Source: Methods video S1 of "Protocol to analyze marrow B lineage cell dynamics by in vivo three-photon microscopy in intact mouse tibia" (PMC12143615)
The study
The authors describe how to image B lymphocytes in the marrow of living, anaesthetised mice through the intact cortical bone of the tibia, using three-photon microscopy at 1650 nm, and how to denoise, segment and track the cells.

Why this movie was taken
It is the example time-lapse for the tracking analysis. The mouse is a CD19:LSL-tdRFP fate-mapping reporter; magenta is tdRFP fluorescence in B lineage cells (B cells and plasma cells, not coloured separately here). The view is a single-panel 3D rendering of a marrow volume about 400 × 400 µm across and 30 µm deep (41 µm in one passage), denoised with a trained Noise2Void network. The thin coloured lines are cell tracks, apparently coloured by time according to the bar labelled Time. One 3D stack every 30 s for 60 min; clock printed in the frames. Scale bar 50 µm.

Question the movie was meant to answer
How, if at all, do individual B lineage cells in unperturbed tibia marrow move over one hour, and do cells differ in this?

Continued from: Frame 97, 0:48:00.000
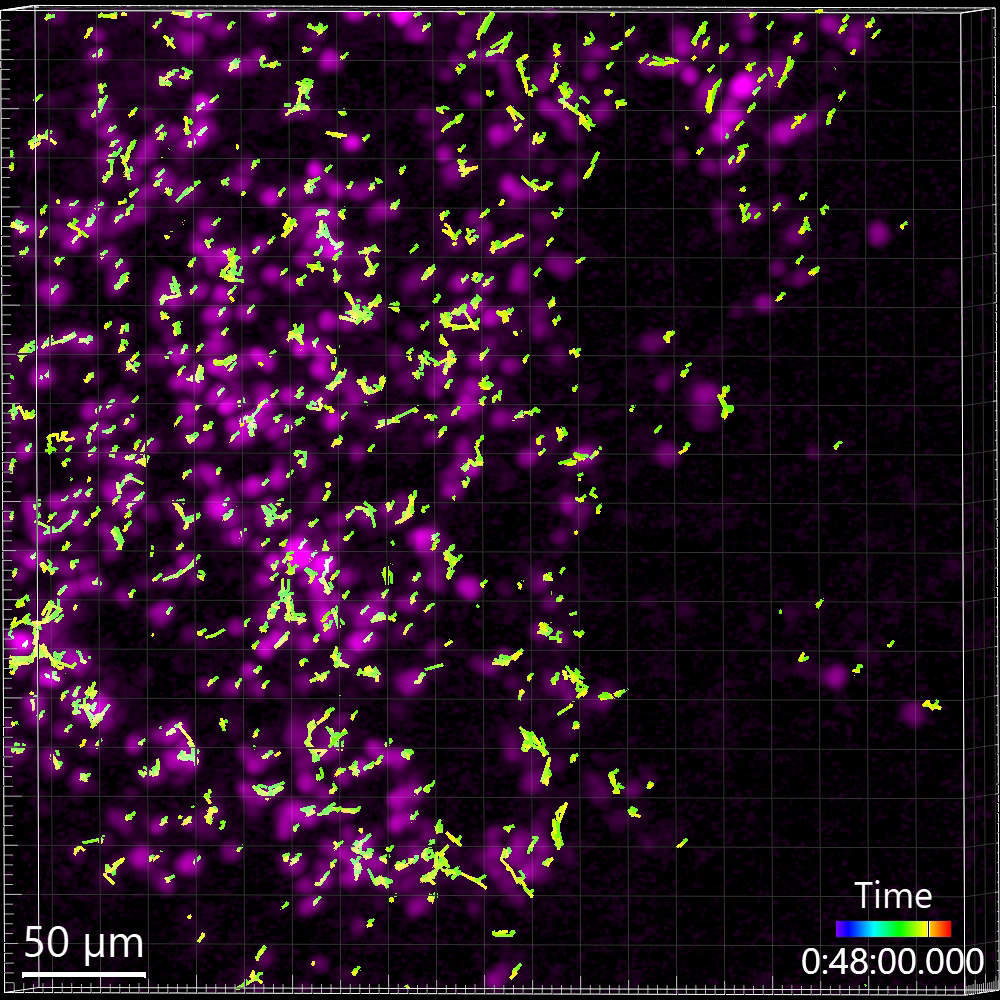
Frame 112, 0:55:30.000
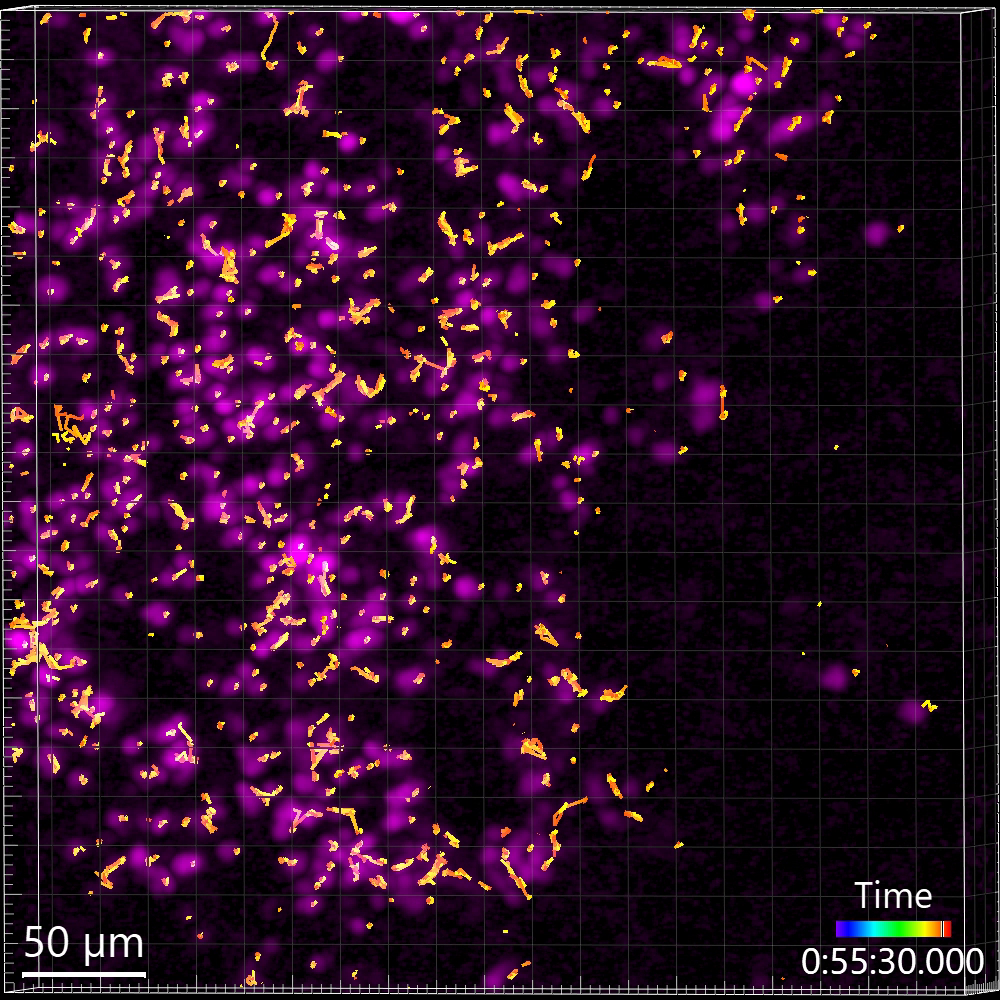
A new B lineage cell appears in the dark gap beside the sparse region's border, while most others show their anchored state. The gap is empty at 54:00; a faint cell is there at 54:30, brighter at 55:00, and still in place at 55:30. It could have come up from another depth or been caught from a vessel. The movie cannot separate these.

The tissue completes its small shift by 48:30, then creeps back about 1.2 µm by 52 minutes. At 49:30–50 many parallel dashes shorten, even beside isolated cells, as the jump at 40 minutes leaves the ten-minute history. Some alignment remains from the later, smaller shift.

Deep in the crowd, the cell that had been sliding toward its neighbours can no longer be told apart by about 49:30. The zigzag drawn there from 50 to 55 minutes spans some 15 µm, but it jumps among fixed cells, so it probably joins several identities. A bent path of 25–30 µm near the sparse border, and a straight stroke beside the cluster across the sparse region, likewise lie over cells that stay put.

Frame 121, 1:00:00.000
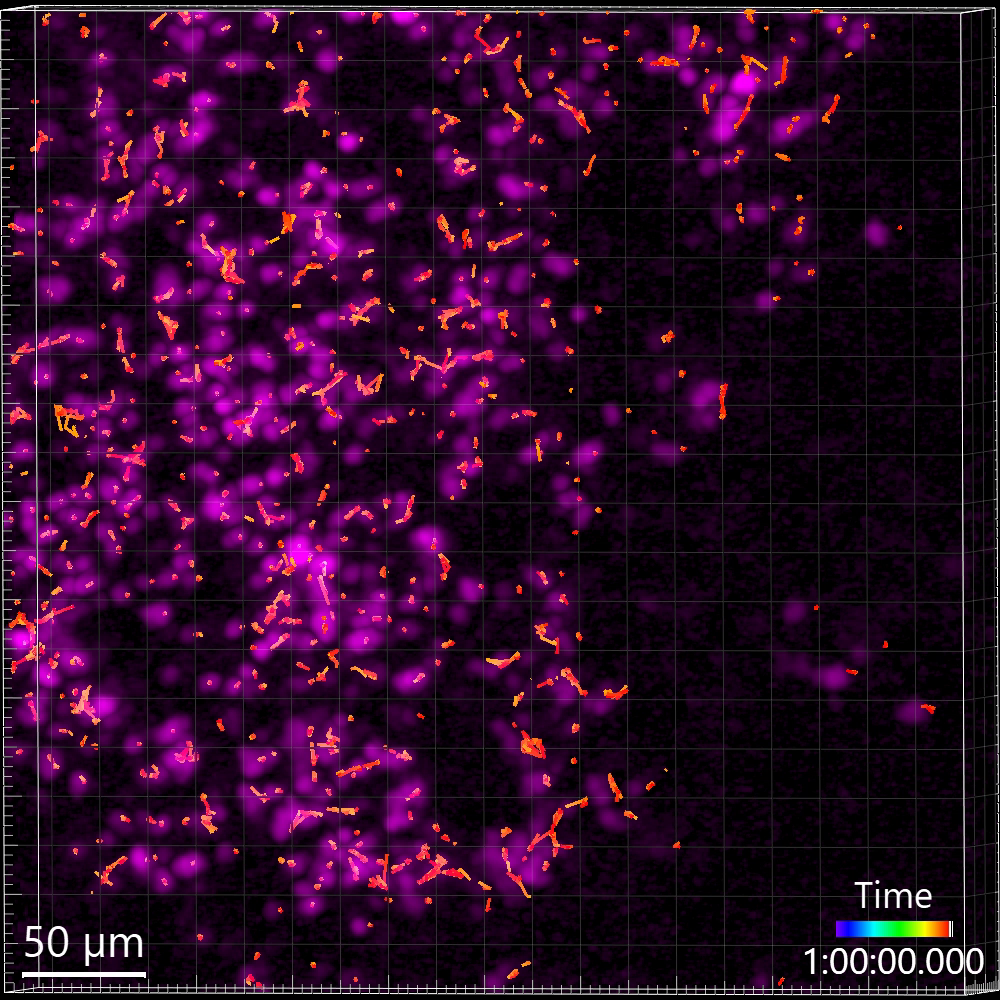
The B lineage cells end the hour mostly anchored, with individual cells still coming into view rather than a population on the move. The bright clusters and isolated cells keep their places to within about 1 µm over these minutes, so niche retention probably lasts the hour for many of them. The cell that appeared in the dark gap at 54:30 is still there at 60 minutes without travelling, as if it has been caught or settled.

The last aligned dashes fade to dots by about 59 minutes, when the shift at 48 minutes leaves the track history, confirming that the marrow had been quiet since.

The zigzag gains little and loses its older segments. Along the sparse region's border, a bent path reaches roughly 30 µm, but it forms by joining separate tracks and the cells beneath keep their places. A track of about 10–12 µm beside the bright cells across the sparse region has the same weakness, since those cells do not move.

On the sparse side, faint spots brighten again beside existing track dots while the bright isolated cells hold steady, which looks more like small movements in depth than new arrivals.

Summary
Tibia marrow holds most B lineage cells in place while a few crawl, and some appear or vanish suddenly. From other work, stromal CXCL12 and VCAM-1 retain these cells, while actin drives crawling when adhesion allows it. Neither is labelled here.

In the first 10 minutes two neighbouring tdRFP-positive cells crawled about 20 µm, at roughly 2 µm/min, then vanished one after the other by 11 minutes. Another cell appeared abruptly at 33 minutes, crawled about 12 µm, paused, and vanished at 47:00–47:30. Others were lost abruptly at about 35 and 43 minutes, and one appeared in a dark gap at 54:30. These changes happened while neighbours stayed, so they may be exchange with vessels, but no vessel is labelled.

The marrow itself jumped by about 2 µm at 17:30–18:00, 2.4 µm at 39:30–40:00 and in two smaller steps at 47:30–48:30. Each jump drew parallel dashes that lasted about ten minutes. At 60 minutes isolated cells lay about 2–5 µm from their starting places, close to the shared drift of 3.6 µm.

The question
The movie answers it in part. Most B lineage cells move little: after removing shared drift, cells followed over ten minutes were displaced by a median of about 1 µm. At 58 minutes a cell still lay within 3 µm of more than half of the starting positions, and of about 80% of the brightest ones, against about 11% expected by chance. Unmatched cells may have moved, dimmed or shifted in depth. Cells clearly differ, because a few crawl 10–20 µm past fixed neighbours.

The size of the motile fraction remains uncertain. Tracks show only about the last 10 minutes, and many long tracks near the crowded region's border lie over cells that do not move, so they are probably identity swaps. Related three-photon work in tibia found mean displacement rates of about 0.55 µm/min for B cells and 0.38 µm/min for plasma cells, with a slower and a faster plasma cell group (PMC11466647). The single label cannot say which kind moves here.

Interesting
1. Crawling cells vanish at near full brightness within 30 s, two of them close together in place and time. They may be swept into sinusoids, or may drop quickly in depth. The disappearances are fairly certain, their cause a guess. A vessel dye, a deeper volume and faster stacks would test this; blocking sphingosine-1-phosphate receptors should reduce true exits.

2. Bright cells remain clustered for the hour, including the group across the sparse region. They may share a stromal niche or be clonal relatives. Persistence is fairly certain, its cause a guess. A plasma cell reporter, labelled CXCL12-producing stroma and multicolour clonal marking would test this; blocking CXCR4 or VLA-4 would test anchoring.

3. The border between crowded and sparse regions barely moves. It may mark a vessel, a physical barrier or a limit of niche support, but poor signal could also make a region look sparse. The stable pattern is fairly certain, its meaning is not. Imaging vessels, bone by third-harmonic signal and all nuclei would separate these possibilities.

